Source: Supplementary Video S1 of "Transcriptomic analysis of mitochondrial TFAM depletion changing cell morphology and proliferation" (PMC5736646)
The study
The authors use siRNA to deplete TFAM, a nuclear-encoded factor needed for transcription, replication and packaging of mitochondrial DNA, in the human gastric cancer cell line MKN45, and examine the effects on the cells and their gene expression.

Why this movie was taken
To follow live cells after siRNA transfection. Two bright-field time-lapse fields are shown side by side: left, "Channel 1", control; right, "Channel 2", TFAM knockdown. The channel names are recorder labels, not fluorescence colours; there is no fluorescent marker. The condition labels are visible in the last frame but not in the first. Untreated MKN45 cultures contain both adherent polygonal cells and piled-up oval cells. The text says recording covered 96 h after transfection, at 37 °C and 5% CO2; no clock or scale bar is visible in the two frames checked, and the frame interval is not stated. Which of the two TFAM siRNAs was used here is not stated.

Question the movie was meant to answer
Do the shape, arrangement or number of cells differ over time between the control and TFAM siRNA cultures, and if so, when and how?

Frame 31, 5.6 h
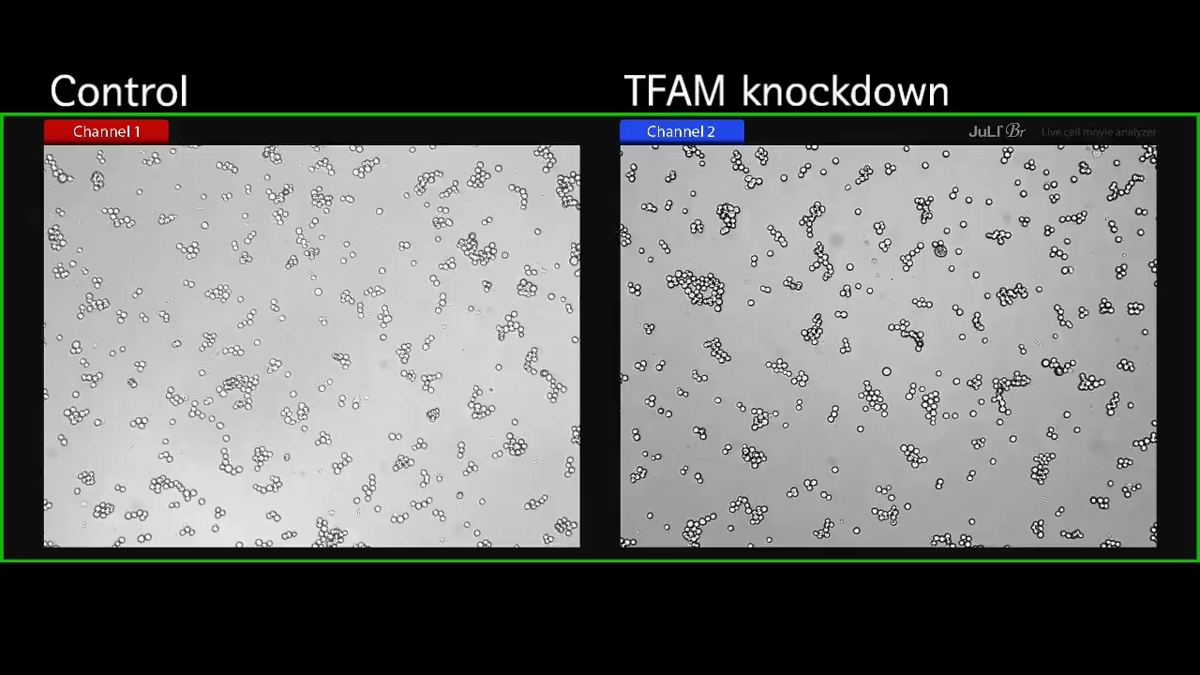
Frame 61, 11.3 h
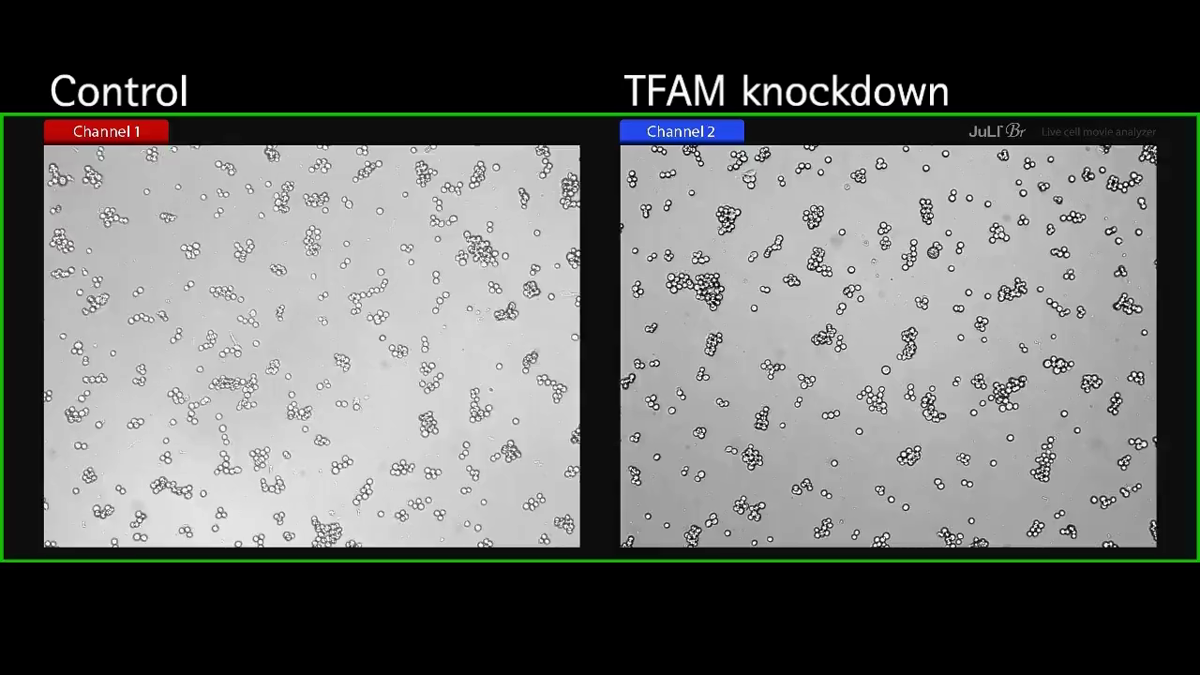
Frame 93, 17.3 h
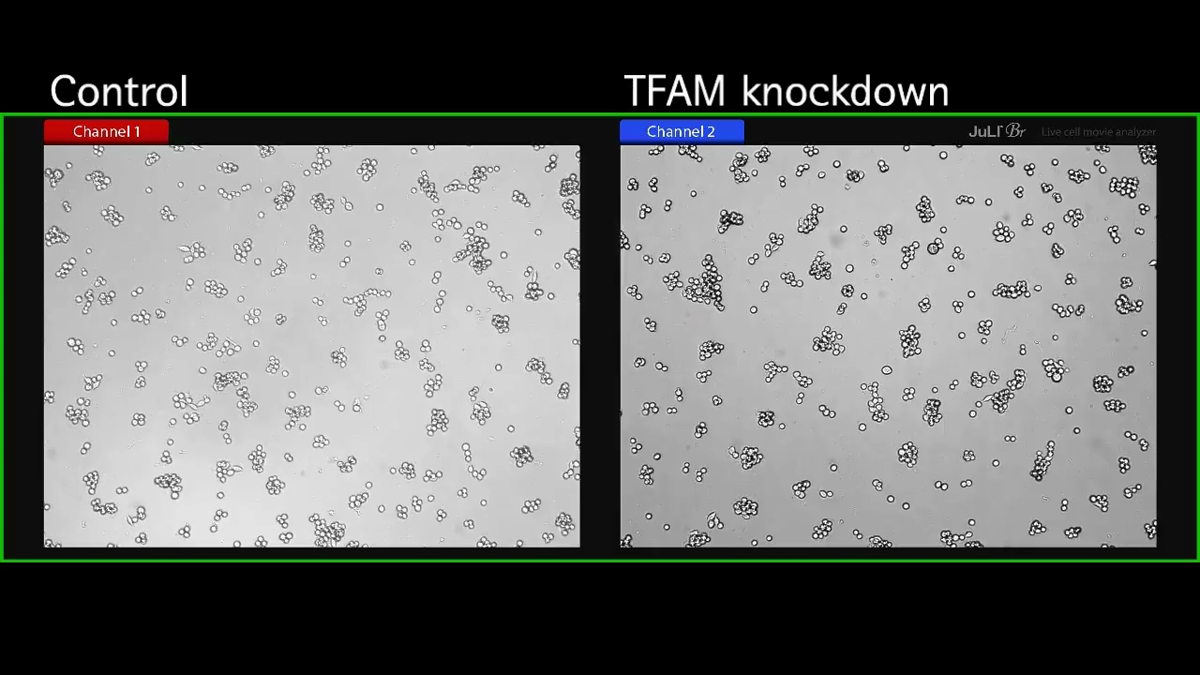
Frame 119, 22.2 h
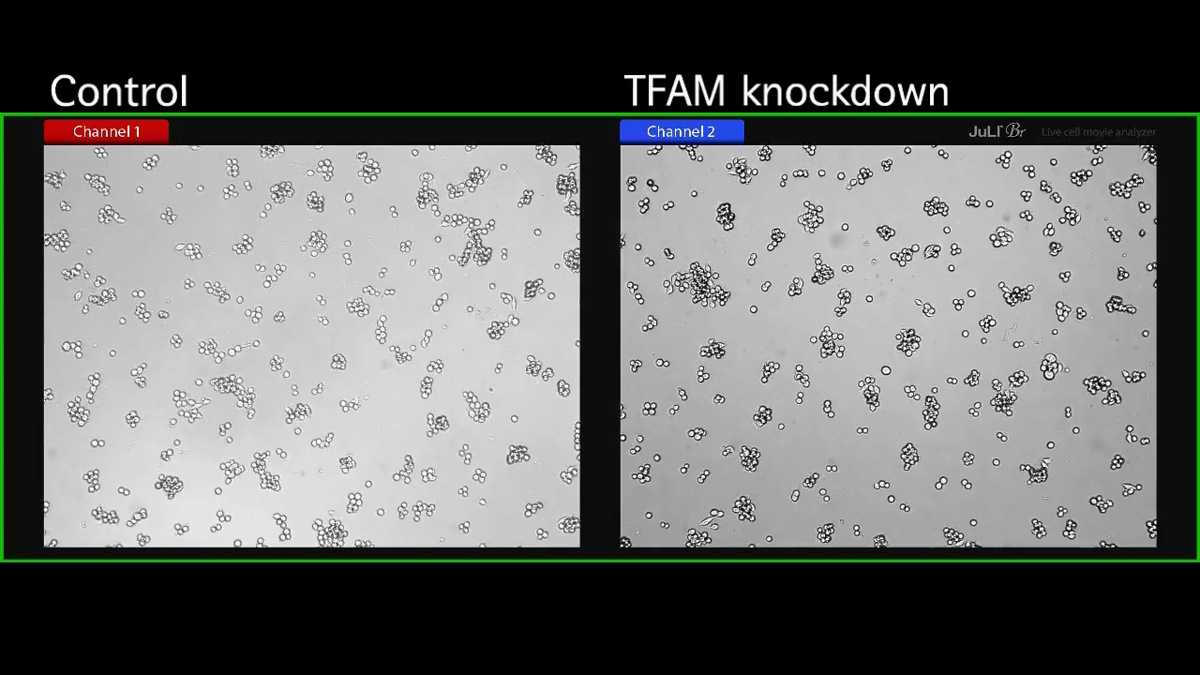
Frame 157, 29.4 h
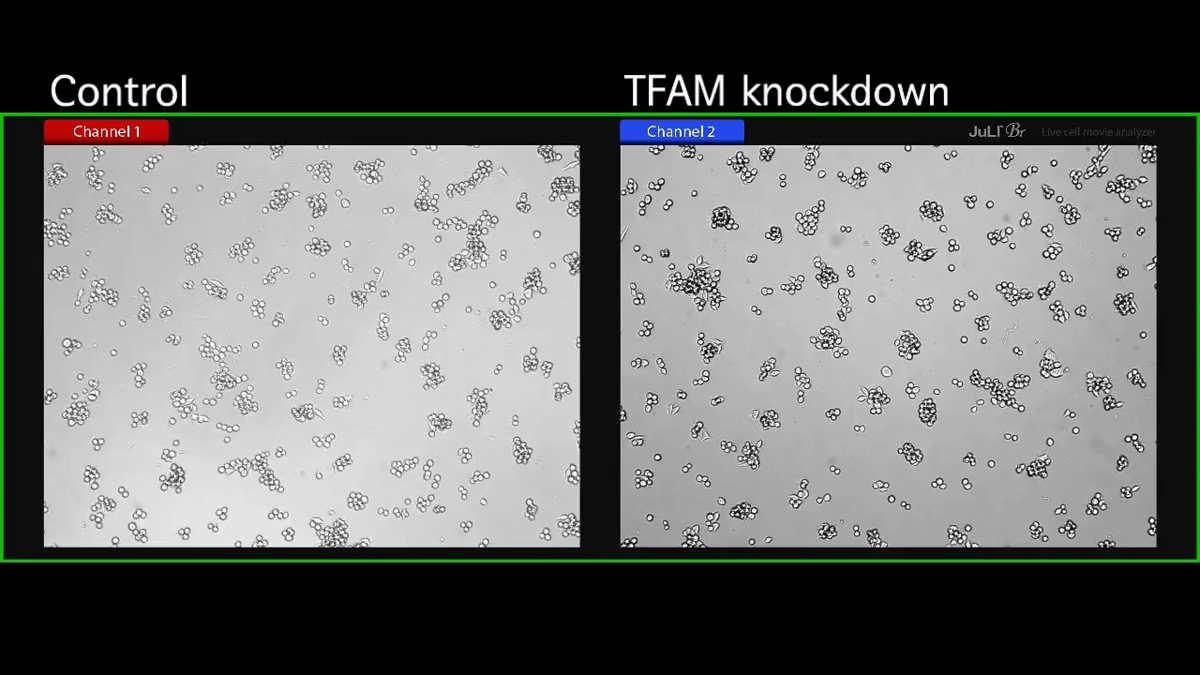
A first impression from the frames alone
A solitary knockdown cell stays round and in place for about 60 h, spreads, then divides. In the sampled close-ups a lone round cell holds nearly the same place from about 5.5 to 65.7 h, with no neighbour contact and no lasting pair, while nearby groups move and other cells divide. It is a spindle by 68.5 h, stays extended to about 79 h, is a sphere by 81.7 h and cleaves at 83.2 h. Many other round cells divide without spreading, so this one may have been in a long arrest that ended only once it gripped the dish. Its stillness also suggests that an unspread cell can be weakly tethered. The arrest and its release by anchorage are inference; one cell cannot link them to TFAM. The earlier notes report only the division.

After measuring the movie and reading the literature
A lone round cell waits days, then divides
One isolated cell in the TFAM-knockdown culture stayed round and in place for about 65 hours, then stretched out and divided at about 83 hours, but 22 of 28 other and similar isolated cells that could be scored divided while still round, so gripping the dish was not generally needed for division.

What could not be tested comes first: no cell-cycle marker, no true volume, no adhesion manipulation and no second movie exist, so arrest and its release by anchorage remain untested.

What is seen is one cell, and the first reader described it correctly. It sits alone at 692,193 in the TFAM panel from the first frame, was tracked without a gap from frame 31 to 430, and wandered less than half its diameter until frame 340. It was oval at about 65 h, clearly elongated by 66.6 h, a long spindle at 81 h, round again by about 82 h and cleaving at about 83 h; both daughters then spread. Duplicated frames and drift were excluded.

Long pause: its area was nearly flat at frames 231-330 (0.04 +/- 0.06 px/h), but its earlier growth was not exceptional, and no other cell could be compared during the plateau. Near-quiescence is a fair inference only for that period.

Release by gripping: 22 of 28 isolated cells scored to a first division divided without clear spreading, 16 of 20 in knockdown and 6 of 8 in control. In six that spread, the delay to division ran from about 6 to 42 h. Two more spread partly or fully without visible division, although near neighbours. In this cell, area began to rise about 3 h before elongation by the same rule, but flattening could do that. Anchorage is therefore not a general requirement here; for this single cell it is not excluded.

A simpler pattern covers the knockdown cohort: smaller isolated cells divide later (Spearman -0.77 in 20 dividers; concordance 0.79 in 48 cells with censoring, p<0.001). In control the trend points the same way but is not significant (0.67, p=0.12, 8 divisions), and division size varies, with cells at 52, 54 and 84 px. Time to first division did not differ between panels (log-rank p=0.48), a weak test. One control daughter took about 69 h to divide.

The paper reports population slowing and calls polygonal cells growth-arrested; its six figures and the text read contain no single-cell timing. Slow-cycling cells with reversible pauses are known, as is size-dependent G1. What remains is one MKN45 example: some spread cells in a TFAM siRNA culture do divide. A well-confirmed, mostly ordinary long-tail case.

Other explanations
1. Anchorage released an arrest in this cell (about 15%). The event sequence, round then spread then divided, is seen; the cause is untested.
For: growth was near zero, then rose around spreading, and division followed in 17 h; published work allows it in quiescent cells.
Against: 22 of 28 scored cells divided without clear spreading, though those need not have been arrested. Approximate spreading-to-division delays in six cells were K34 6 h, K51 11 h, K11 17 h, K59 19 h, C4 19 h, C41 42 h. K37 became teardrop-shaped and K4 spread and re-rounded, without visible division by the end (both near neighbours). By one common rule, projected area rose at frames 333-337 and elongation at 347-354, about 3 h later; early flattening could also raise area, so order is suggestive only.
2. TFAM loss caused this delay (about 15%).
For: the paper reports population slowing.
Against: isolated cells showed no difference in time to first division (log-rank p=0.48, 48 knockdown with 20 divisions, 40 control with 8; medians 46 and 47 h). This is one field each, heavily censored at contact, and cannot exclude an effect. Knockdown in this cell is unknown.
3. Replacement, lost daughter, drift or duplicated frames (<2%): checks.
4. Tethering: staying put is seen; control cells C13 (1.6 x 1.2 px) and C26 (2.4 x 3.0 px) did so too over shorter spans. Weak adhesion and simple settling are not distinguished.

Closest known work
Nearest: PMC6433297 (opened, passages): slow-cycling human cells, a long right tail of intermitotic time and a long-lived reversible state; same kind of behaviour, but in MCF10A with CDK2/p21 reporters.
Also opened as passages:
- PMC6095894: G1 duration falls with volume at birth in HT29 and HeLa; resembles the size-delay relation here, with real volumes.
- PMC3535415: cycling cells progress without spreading, whereas re-entry from quiescence needs cytoskeletal tension; different cells, drugs.
- PMC9122823: lobular breast cancer cells arrest in G0/G1 without anchorage, with re-entry on anchorage discussed; suspension culture.
- PMC6122981: adhesion area rises G1 to S and falls in G2 (HeLa), so spreading can follow cycle progression.
- PMC6584511: TFAM knockdown gives G1 accumulation in U-2 OS, MCF7, Hep G2; population data.
- PMC5736646: the source.
What is left as new: one MKN45 example in a TFAM siRNA culture, without a marker.

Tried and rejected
Two multiprocessing scripts gave no output, replaced by a serial run. Other left-hand candidates did not fit the dates. C36 is a smudge. Automated fates were not trusted at contact, so fates were scored on strips. My first statement that the cell grew at under a third of the cohort rate was withdrawn after age-matched windows. The comparison of median division times in dividers only was replaced by a censored test. Searches on MKN45 adhesion and dormancy gave no matching single-cell report.

